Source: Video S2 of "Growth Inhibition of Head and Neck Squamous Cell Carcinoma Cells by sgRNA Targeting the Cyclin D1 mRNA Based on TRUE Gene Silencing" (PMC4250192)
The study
The authors design small guide RNAs (sgRNAs) meant to direct the cell's own enzyme tRNase ZL to cut the mRNA of cyclin D1, a G1 cell-cycle regulator. They test them in cultured human head and neck squamous cell carcinoma cells.

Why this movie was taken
It is part of the imaging of where the sgRNA goes when it is added without transfection reagent. HSC-3 cells were plated, cultured for 24 h, then given 200 nM naked sgH5 (a seven-nucleotide sgRNA against cyclin D1) labelled with Alexa568. Red is the labelled sgRNA; blue is most likely the nuclear dye Hoechst 33342 (stated for the companion video, not for this one); grey is apparently a transmitted-light view of the cells. Single panel, confocal, living cells. The caption says one image every 10 min from 6 to 24 h after sgRNA addition; the file has only about 60 frames, fewer than this implies, so the exact time per frame is unsure. No clock or scale bar is visible in the frames supplied.

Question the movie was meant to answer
Where is the labelled sgRNA in living cells over time, and how do the cells look and behave during this period?

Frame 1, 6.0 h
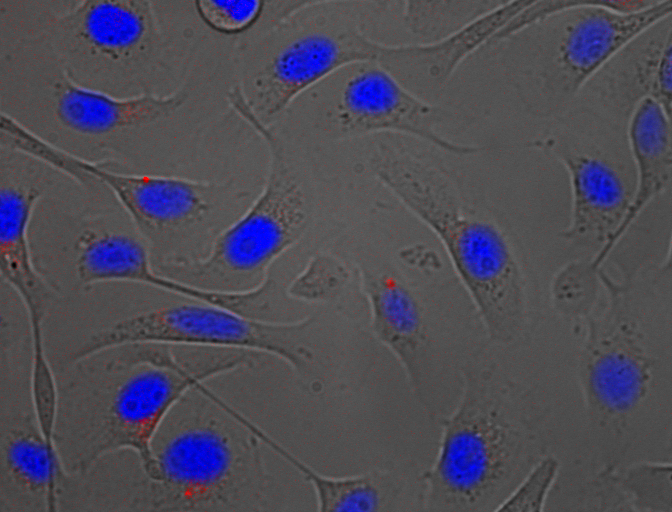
These HSC-3 carcinoma cells have taken up some labelled sgH5 without a transfection reagent, and at 6 h it sits in small cytoplasmic clusters beside the nucleus. Cyclin D1 normally activates CDK4/6, helping a cell pass through G1. tRNase ZL normally trims the 3′ ends of precursor tRNAs. A seven-nucleotide guide such as sgH5 is designed to pair with cyclin D1 mRNA so that the duplex resembles a pre-tRNA, inviting the enzyme to cut it. To act, the guide must reach a compartment that holds both enzyme and target, so the movie asks where it goes.

Uptake is uneven: several cells carry clear puncta, often grouped on one side of the nucleus, while others show almost none. That pattern suggests endosomes or lysosomes gathered near the cell centre, though no marker here identifies them, and the label cannot show whether the RNA is intact or free in the cytosol. Nuclei show no obvious accumulation; the fine scattered specks look like detector noise. Most cells appear healthy, spread and sparse, with long tails and thin processes typical of motile cells, and intact interphase nuclei with dark, probably nucleolar, gaps. One rounded cell at the field's edge could be entering mitosis or detaching.

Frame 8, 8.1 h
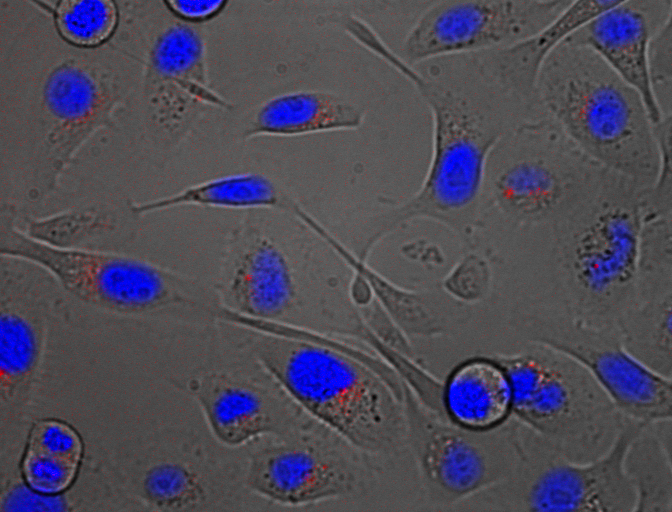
The HSC-3 cells remain motile and at least one divides, so the guide has not halted the cycle across this population. A rounded cell low in the field stays round from about 7.2 to 7.8 h, then by 8.1 h is pinched into two lobes, each holding DNA, which fits cytokinesis. Cyclin D1 acts in G1, so this cell had probably passed that point before any knockdown could matter.

Another cell at the upper edge retracts its spread margin and rounds up by 7.2 h, but has not divided. The rounded cell noted at 6 h is still round two hours later, leaving slow mitosis or detachment open. A cell that crawled in from the side has a lobed, irregular nucleus, perhaps from an earlier faulty division or damage.

Labelled sgH5 travels with the migrating cells as perinuclear puncta, now visible in more of them. In one cell a single bright spot gives way to several along the nucleus, consistent with moving vesicles. No clear nuclear or diffuse cytosolic pool appears.

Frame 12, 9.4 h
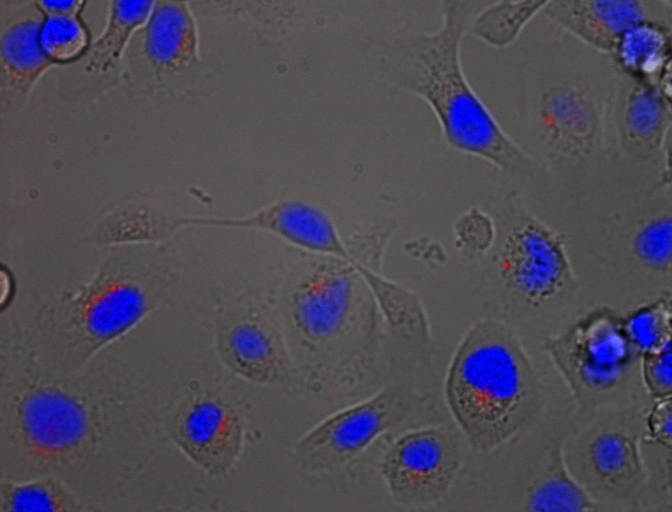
The population keeps dividing while sgH5 gathers beside nuclei. The divided cell near the lower edge separates by 8.4 h; its daughters bleb at 8.7 h as they move out of the field. The upper-edge cell that rounded up by 7.2 h holds its DNA in a bar, like a metaphase plate, at 8.7 h and becomes two rounded, DNA-containing halves by 9.4 h, so it divides too. The neighbouring cell already round at 6 h is a different one; it slips out of view undivided after 8.7 h, leaving slow mitosis or detachment open.

A third round cell, beside a neighbour with a lobed nucleus, also divides: at 8.7 h it is elongated around two parallel DNA masses, as in anaphase, and by 9.1 h these lie in separate lobes. The bubbling and ragged outline at 9.4 h then resemble the blebbing of the first pair of daughters. Cortical tension around cytokinesis explains this better than apoptosis, although overlap hides the final outcome.

A long, motile cell retracts its processes between 8.7 and 9.1 h, and its labelled puncta form a crescent against the nucleus. Puncta also tighten into a cluster in a large granular cell. This suggests, without proving, dynein-driven transport of endosomes or lysosomes towards the centrosome, with no visible release of guide into cytosol or nucleus.

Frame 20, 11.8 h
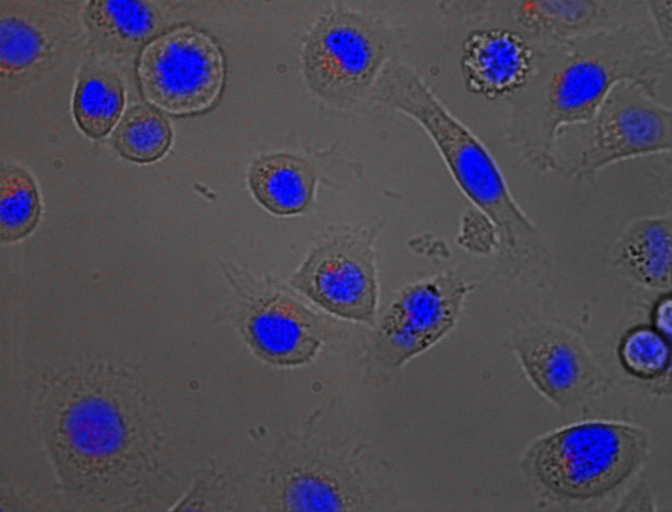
These carcinoma cells keep crawling and contracting while most of their labelled sgH5 stays in perinuclear puncta. The long central cell pulls its nucleus toward its distant cytoplasmic lobe; between 10.9 and 11.5 h the tether collapses, bringing the lobe's puncta beside the nucleus, probably through actomyosin contraction. In the granular cell, one bright punctum shifts around the lobed nucleus without spreading, as a vesicle would. The flat cell at lower left shows diffuse label over its nucleus, but vesicles above or below it could produce that overlap, so nuclear entry is not established.

A large round cell returns at the upper edge by 9.7 h, probably the one already round at 6 h, and stays round to 11.8 h without dividing, its diameter growing by about a quarter from 10.0 h. Its DNA forms a compact, coarsely textured central mass with no visible metaphase plate, so a prolonged arrest in early mitosis is plausible; contraction followed by swelling remains possible. Another cell, rough-edged since it came in near the upper right, still blebs at 11.8 h, its DNA in one mass; this persistence makes early apoptosis plausible. No untreated cells are shown, so neither outcome can be assigned to cyclin D1 loss.

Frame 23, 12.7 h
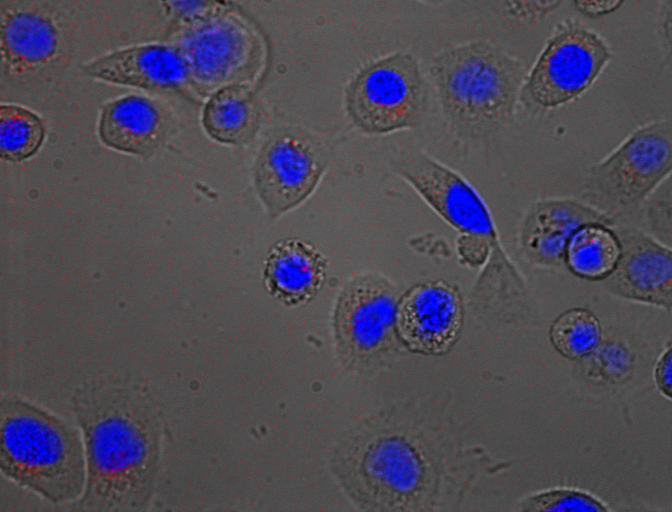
Rounding and blebbing in these cells can be reversible, which corrects my last note. The upper-right cell I thought might be in early apoptosis stops blebbing by 12.1 h, turns smooth and round, and is spread flat by 12.4 to 12.7 h with one paler nucleus. Actomyosin contraction against a weakened cortex, followed by renewed adhesion, would explain this.

Two others now begin the same way. The polygonal central cell pulls in its margins and blebs by 12.1 h, and is a compact, still blebbing sphere from 12.4 h. Its granular neighbour rounds up over the same interval. Neither divides, so mitotic entry, transient contraction and early death all remain open.

The large round cell instead flattens or swells, its compact DNA growing much broader and fainter without division. If it had been held in mitosis, this would fit exit without cytokinesis, which in other cells leaves one tetraploid cell (PMC6274067); simple swelling would look similar here.

The central cell's sgH5 cluster persists through rounding, as expected if it is enclosed in vesicles. In the flat lower-left cell, label once overlying the nucleus lies mostly along its edge by 12.7 h, weakening the case for nuclear entry.

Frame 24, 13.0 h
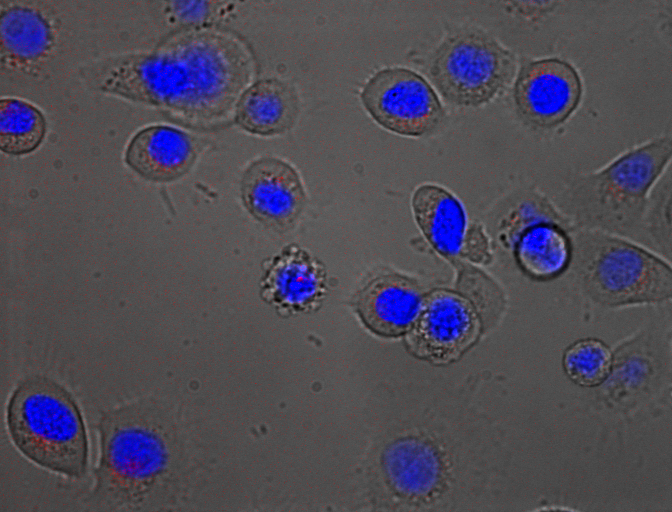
Several carcinoma cells shorten together over about 20 minutes, probably as actomyosin contraction outpaces adhesion. The spindle-shaped central cell pulls in its upper end and becomes an oval body, joined by a narrow neck to a broad lamella that now reaches its granular neighbour. Its nucleus shortens with the body. The polygonal cell near the upper right also becomes round, its sgH5 puncta lying in an arc beside an intact, uncondensed-looking nucleus, so mitosis is not yet evident.

The compact round cell, blebbing since about 12.1 h, now throws out larger blebs, its DNA still patchy and undivided. Apoptosis is possible, but reversible blebbing seen here earlier argues against calling it. Its bright sgH5 spot persists, suggesting that the vesicles remain intact. The granular cell stays rounded but broadens slightly.

The smooth sphere beside the lobed-nucleus cell now lies further over it; riding on top or being engulfed would look alike in this view.

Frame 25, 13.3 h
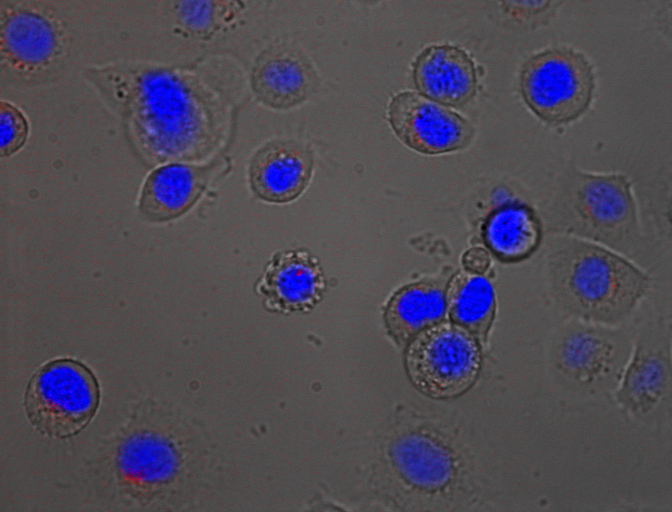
The spindle-shaped cell finishes pulling its body forward: by 13.3 h the nucleus has passed down the narrow neck into the region of the lamella and lies against the granular cell, probably driven by actomyosin contraction towards the better-anchored front. The DNA-free piece of cytoplasm at its rear rounds into a smooth small sphere. The cell is not shedding it now: this nucleus-free fragment was already separate at 6 h, then crept, spread and ruffled beside several cells, so its own cortex still contracts without a nucleus.

Rounding elsewhere again proves reversible. The small round cell at lower right flattens and its nucleus looks paler, while the rounded polygonal cell at upper right broadens with an undivided nucleus, making mitosis less likely there. Conversely, its flat neighbour rounds up with mottled DNA; early chromatin condensation is possible, as is simple contraction. The lower-left spindle cell also rounds.

The blebbing cell persists, its DNA somewhat more compact, so apoptosis remains possible. Labelled sgH5 stays perinuclear, forming a tight cluster beside the flat lower-left cell's nucleus, which further favours vesicles over nuclear entry.

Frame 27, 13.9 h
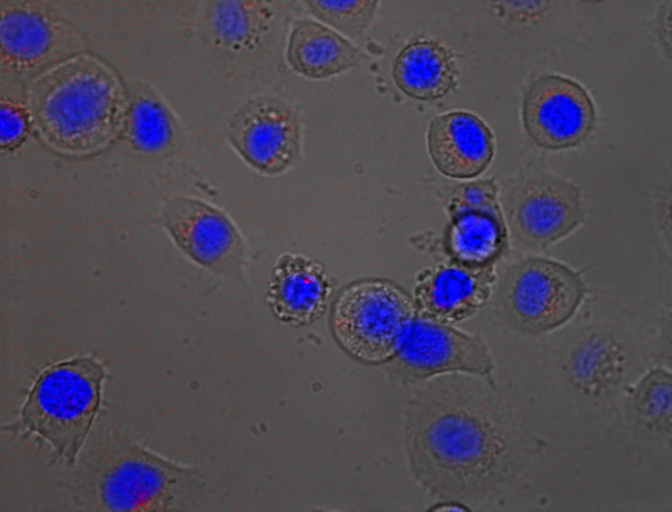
Rounding and respreading continue to alternate in these carcinoma cells, probably as actomyosin tension and adhesion trade dominance. The rounded lower-left spindle cell extends pointed processes by 13.6 h and is spread by 13.9 h with an intact nucleus. In the central cluster, one cell rounds up and blebs while its partner spreads beside the granular cell; their crossing leaves it unclear which was the spindle cell.

At the upper left, the formerly round large cell, now broad with a large, pale nucleus, separates from a smaller cell with intense DNA. Their unequal nuclei, and their overlap since about 12.1 h, show two cells parting rather than a division.

The mottled upper-right cell blebs at 13.6 h and is rounder by 13.9 h, its DNA undivided and without a visible metaphase plate, so contraction looks likelier than mitosis. The isolated blebbing cell has now blebbed for nearly two hours, since about 12.1 h, keeping apoptosis plausible. In the cell just below the mottled one, sgH5 puncta fan through cytoplasm on one side of the nucleus, still discrete and apparently vesicular.

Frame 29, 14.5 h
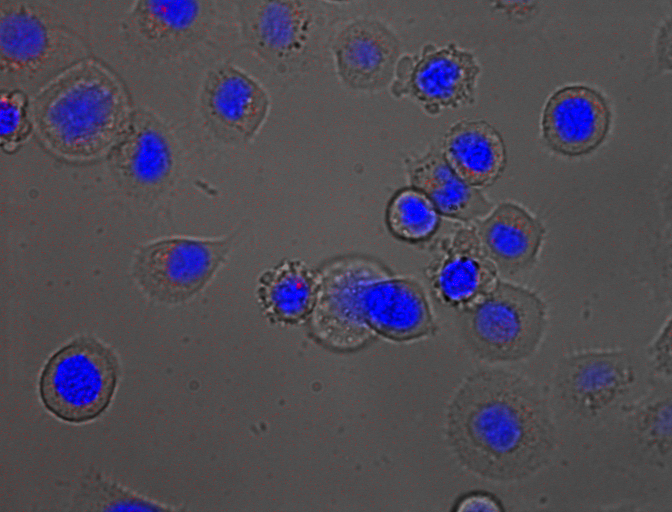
Separation of two cells in the right-hand cluster settles an earlier question: the smooth round cell was riding on its lobed-nucleus neighbour, not being engulfed. By 14.2 h it has slid to one side, and both remain distinct at 14.5 h. The exposed neighbour is spread, with several nuclear lobes, so a past faulty division still fits better than ongoing apoptosis.

Contraction now dominates elsewhere. The lower-left spindle cell retracts its processes by 14.2 h and is a smooth sphere by 14.5 h; the far upper-right cell also rounds. Neither shows a metaphase plate, leaving early mitosis or contraction possible.

Blebbing grows in the mottled cell and starts in the strongly labelled cell at the left edge. In the central blebbing cell, DNA becomes rounder and more compact without fragmenting, so apoptosis is possible but unproven. Imaging stress could contribute too. The isolated blebbing cell keeps its bright sgH5 spot, again suggesting intact vesicles.

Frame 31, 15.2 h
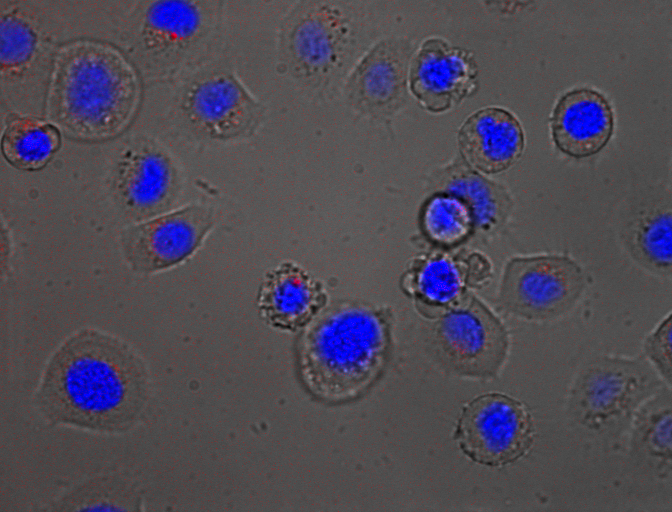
Reversible contraction explains another rounding: the lower-left sphere respreads by 14.8 h and flattens further by 15.2 h with one undivided nucleus, so it was not in mitosis. The large flat cell at lower right does the reverse, rounding up between 14.8 and 15.2 h without condensed or separating DNA.

The central blebbing cell worsens, its small blebs giving way to balloon-like ones around compact, unfragmented DNA. Cytoplasmic pressure pushing membrane off a weakened cortex would explain this; apoptosis remains possible, but nuclear breakup is not seen. The mottled cell's blebs also enlarge, whereas the left-edge cell becomes smoother.

Contacts stay loose: the smooth sphere slides back over its lobed-nucleus neighbour, and another cell moves across the granular one until their outlines nearly coincide, so their nuclei overlap rather than fuse as far as this view shows.

In the left-edge and upper-edge cells, sgH5 remains in puncta beside the nucleus, with no clear diffuse release through these shape changes.

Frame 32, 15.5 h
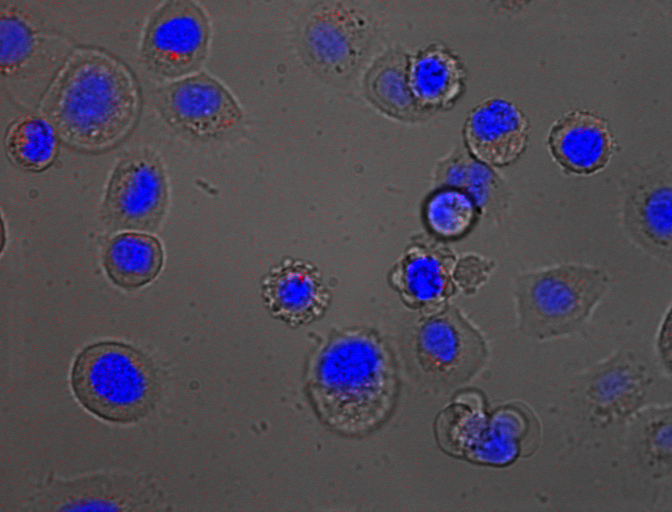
The large cell at lower right goes from smooth rounding to violent blebbing within about 20 minutes: by 15.5 h it throws out several wide, clear balloons, and its nucleus is pushed aside and bent into lobes. Actomyosin pressure probably drives fluid through places where membrane has come off the cortex, deforming the nucleus. Its DNA is neither split into two separate sets nor evenly condensed, so neither division nor late apoptosis is shown.

Beside the central blebbing cell, a ragged, granular, DNA-free body now stands clear. It is most likely the nucleus-free fragment of cytoplasm seen near this spot since early in the movie, partly hidden among neighbouring cells between 13.6 and 14.5 h, rather than a bleb or a new fragment of this cell. The mottled cell's balloons, by contrast, shrink to fine blebs as it partly overlaps its neighbour, so its cortex may be recovering.

Contraction also draws in several left-hand cells. In the upper-edge one, sgH5 stays clustered beside the nucleus. In the spread polygonal cell, puncta above the nucleus loosen towards one side, still discrete, as moving vesicles would.

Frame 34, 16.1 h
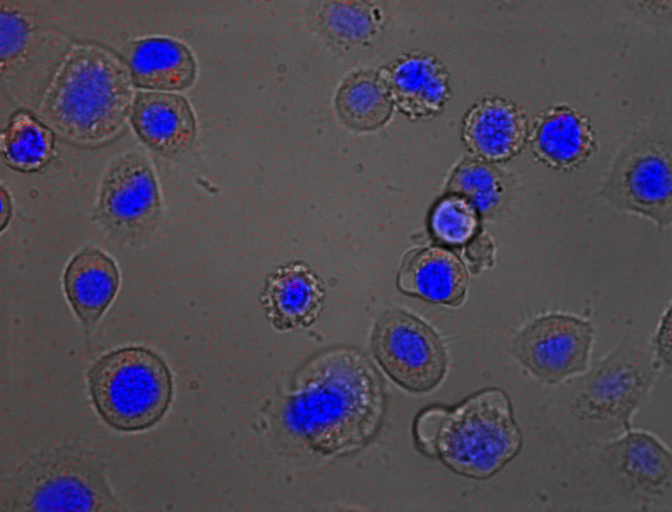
Blebbing is proving reversible even at its most violent. In the large lower-right cell, the balloons change position by 15.8 h, and by 16.1 h most have been drawn in around a broad, undivided nucleus, leaving one wide bleb. The central cell also recovers a mostly smooth outline with its DNA intact, which weakens the case for apoptosis. Both changes fit a cortex rebuilding under the bleb membrane and contracting again, as known from other cells (PMC3989058), although actin is not labelled. The separate DNA-free fragment persists beside the central cell.

Elsewhere blebbing starts anew: the sgH5-rich cell below the mottled one and its right-hand neighbour become covered in fine blebs.

In the isolated blebbing cell, the sgH5 spot is still bright at 15.8 h and dims by about a third at 16.1 h without a visible cytosolic rise. A small shift out of focus would explain this as well as loss of label, so it is no evidence of release. Puncta persist in the two upper-left cells, which flatten against each other. The small left-hand cell leaves its neighbour and becomes teardrop-shaped with a thin tail, so motility continues.

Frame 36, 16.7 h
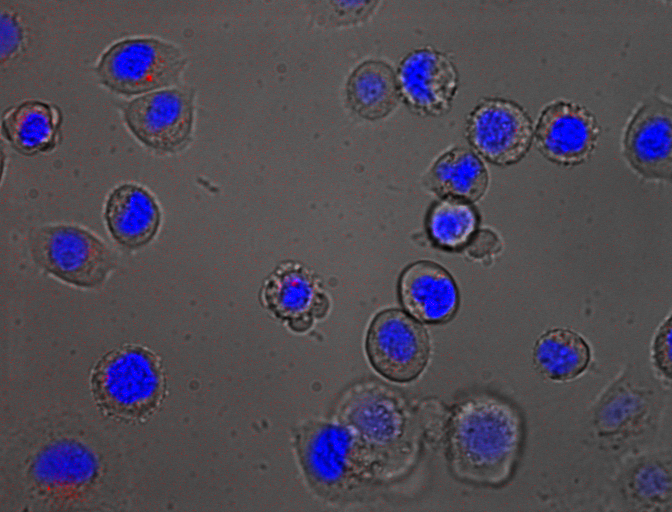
The central blebbing cell recovers fully, becoming a smooth oval by 16.7 h with one indented nucleus. This argues strongly against apoptosis and suggests that its cortex has regained its hold on the membrane. The large lower-right cell likewise draws in its last wide bleb, leaving granular material on one side.

Contraction continues elsewhere: the spread polygonal cell at right becomes a compact sphere, and the lower-left sphere starts fine blebbing. The teardrop cell spreads again. The large pale cell at upper left is gone by 16.7 h, perhaps after its weak attachment gave way, although crawling out of view is possible.

The cells overlapping at the granular cell slide apart enough to show two distinct nuclei, confirming that they had not fused.

In the isolated blebbing cell, the sgH5 spot is fully bright again at 16.4 h, so its brief dimming was probably a focus shift and the vesicles look intact. The flat lower-left cell carries its puncta along one nuclear edge, still outside the nucleus as far as this view shows.

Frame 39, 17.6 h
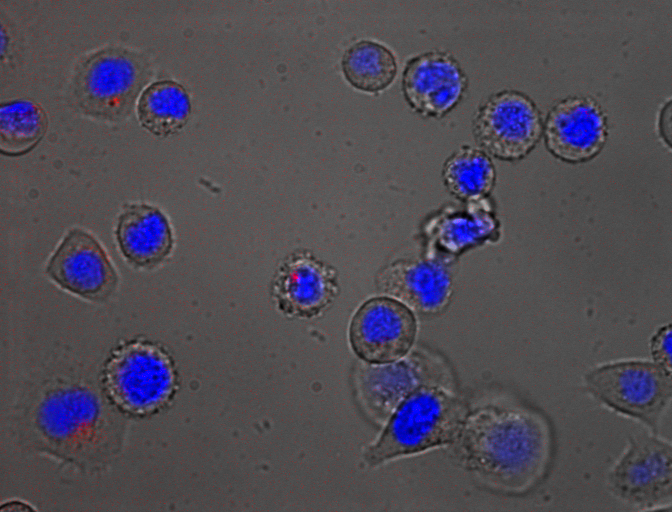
One cell in the right-hand chain collapses abruptly, while most neighbours show reversible shape changes. The smooth round cell that earlier rode on its lobed-nucleus neighbour stays spherical to 17.3 h, then by 17.6 h becomes crumpled and ragged with distorted DNA. It never blebbed noticeably in the preceding hours, unlike the recovered central cell just below it, which keeps one intact nucleus. Violent cortical contraction or the onset of death would both fit; neither nuclear fragmentation nor division is evident. The separate DNA-free fragment beside it is no longer distinct at 17.3 h, probably hidden by the sphere.

Below, the strongly stained cell crosses beneath or over its granular neighbour and forms a pointed spindle. The small round cell at lower right also spreads and grows a long process, so polarity and adhesion remain intact. At upper left, one cell of the flattened pair spreads as the other rounds and blebs.

The isolated cell's balloons give way to fine blebs, suggesting partial cortical recovery, and its bright sgH5 spot persists. In the flat lower-left cell, puncta gather toward one side of the nucleus, still apparently vesicular.

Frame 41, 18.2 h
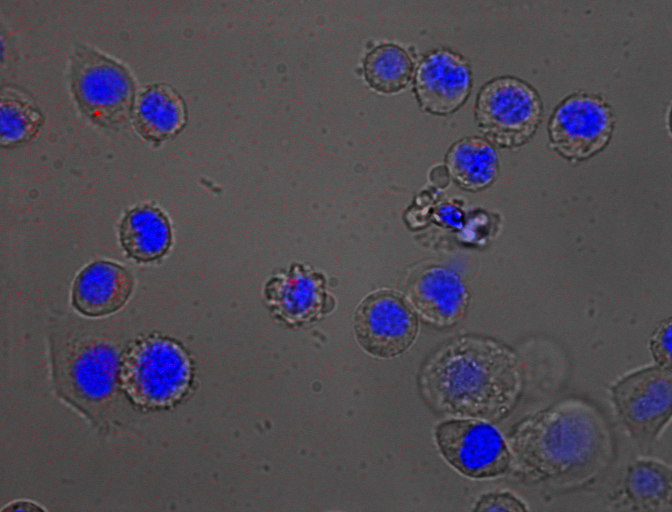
One cell in the right-hand chain is now dying, most likely by apoptosis: the crumpled cell's DNA lies in several compact masses by 17.9 h, and by 18.2 h its body is a cluster of small pieces and vesicle-like spheres, only some with DNA. Caspases usually drive such breakup, but no caspase or membrane-integrity marker is used. This is the cell that had stayed a smooth sphere, whereas the central cell that blebbed hard and recovered still lies below it with one undivided nucleus. Here, then, the visible blebbing history did not predict which cell died. With no untreated cells, the death cannot be credited to cyclin D1 loss.

The granular cell below stays broad, with a faint nucleus, as a large clear bulge appears beside it; a wide bleb or swelling with early membrane damage could explain this. The neighbouring spindle cell retracts its tail, the left polygonal cell rounds up, and the isolated cell's fine blebs enlarge again.

In the upper-left cell, sgH5 remains one tight perinuclear spot. The flat lower-left cell's puncta become hard to distinguish against its round neighbour, so dispersal is unproven.

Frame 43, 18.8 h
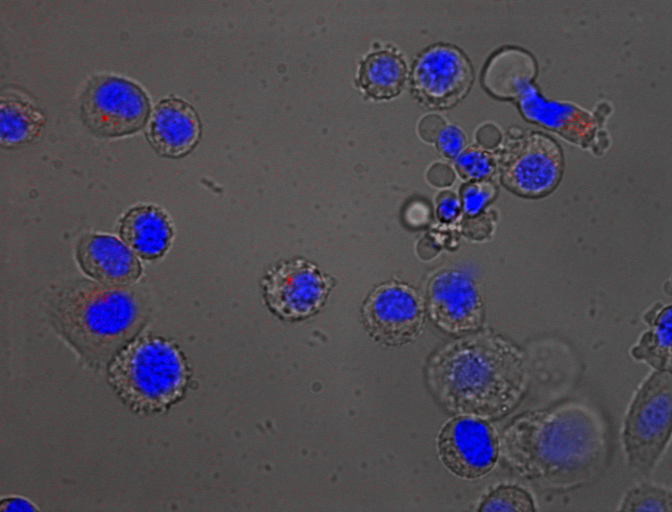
Death may now be taking a second cell in the right-hand chain, the one with the long-standing lobed nucleus above the earlier remains. It bulges on one side at 18.5 h, and by 18.8 h its DNA lies in two joined masses, flanked by clear, DNA-free spheres, as when strong contraction pinches a cell and its nucleus. Apoptosis would fit, but this nucleus was lobed hours ago, so two masses need not mean fragmentation. The first cell's remains spread into more distinct spheres, and the separate nucleus-free fragment is visible again beside them.

The cell at the chain's far end distorts at 18.5 h, then becomes a narrow body with one huge clear balloon. Contraction probably squeezes its nucleus, which tapers into the balloon's neck, while sgH5 puncta crowd the opposite end and stay out of the balloon. Early apoptosis or an extreme reversible bleb would both fit.

The isolated cell's blebs shrink again around its persistent sgH5 spot, and the upper-left cell rounds with its spot intact. In the flat lower-left cell, label fans out as fine specks on one side of the nucleus, so its cluster has loosened. Dispersing vesicles seem likeliest, but some cytosolic release cannot be excluded.

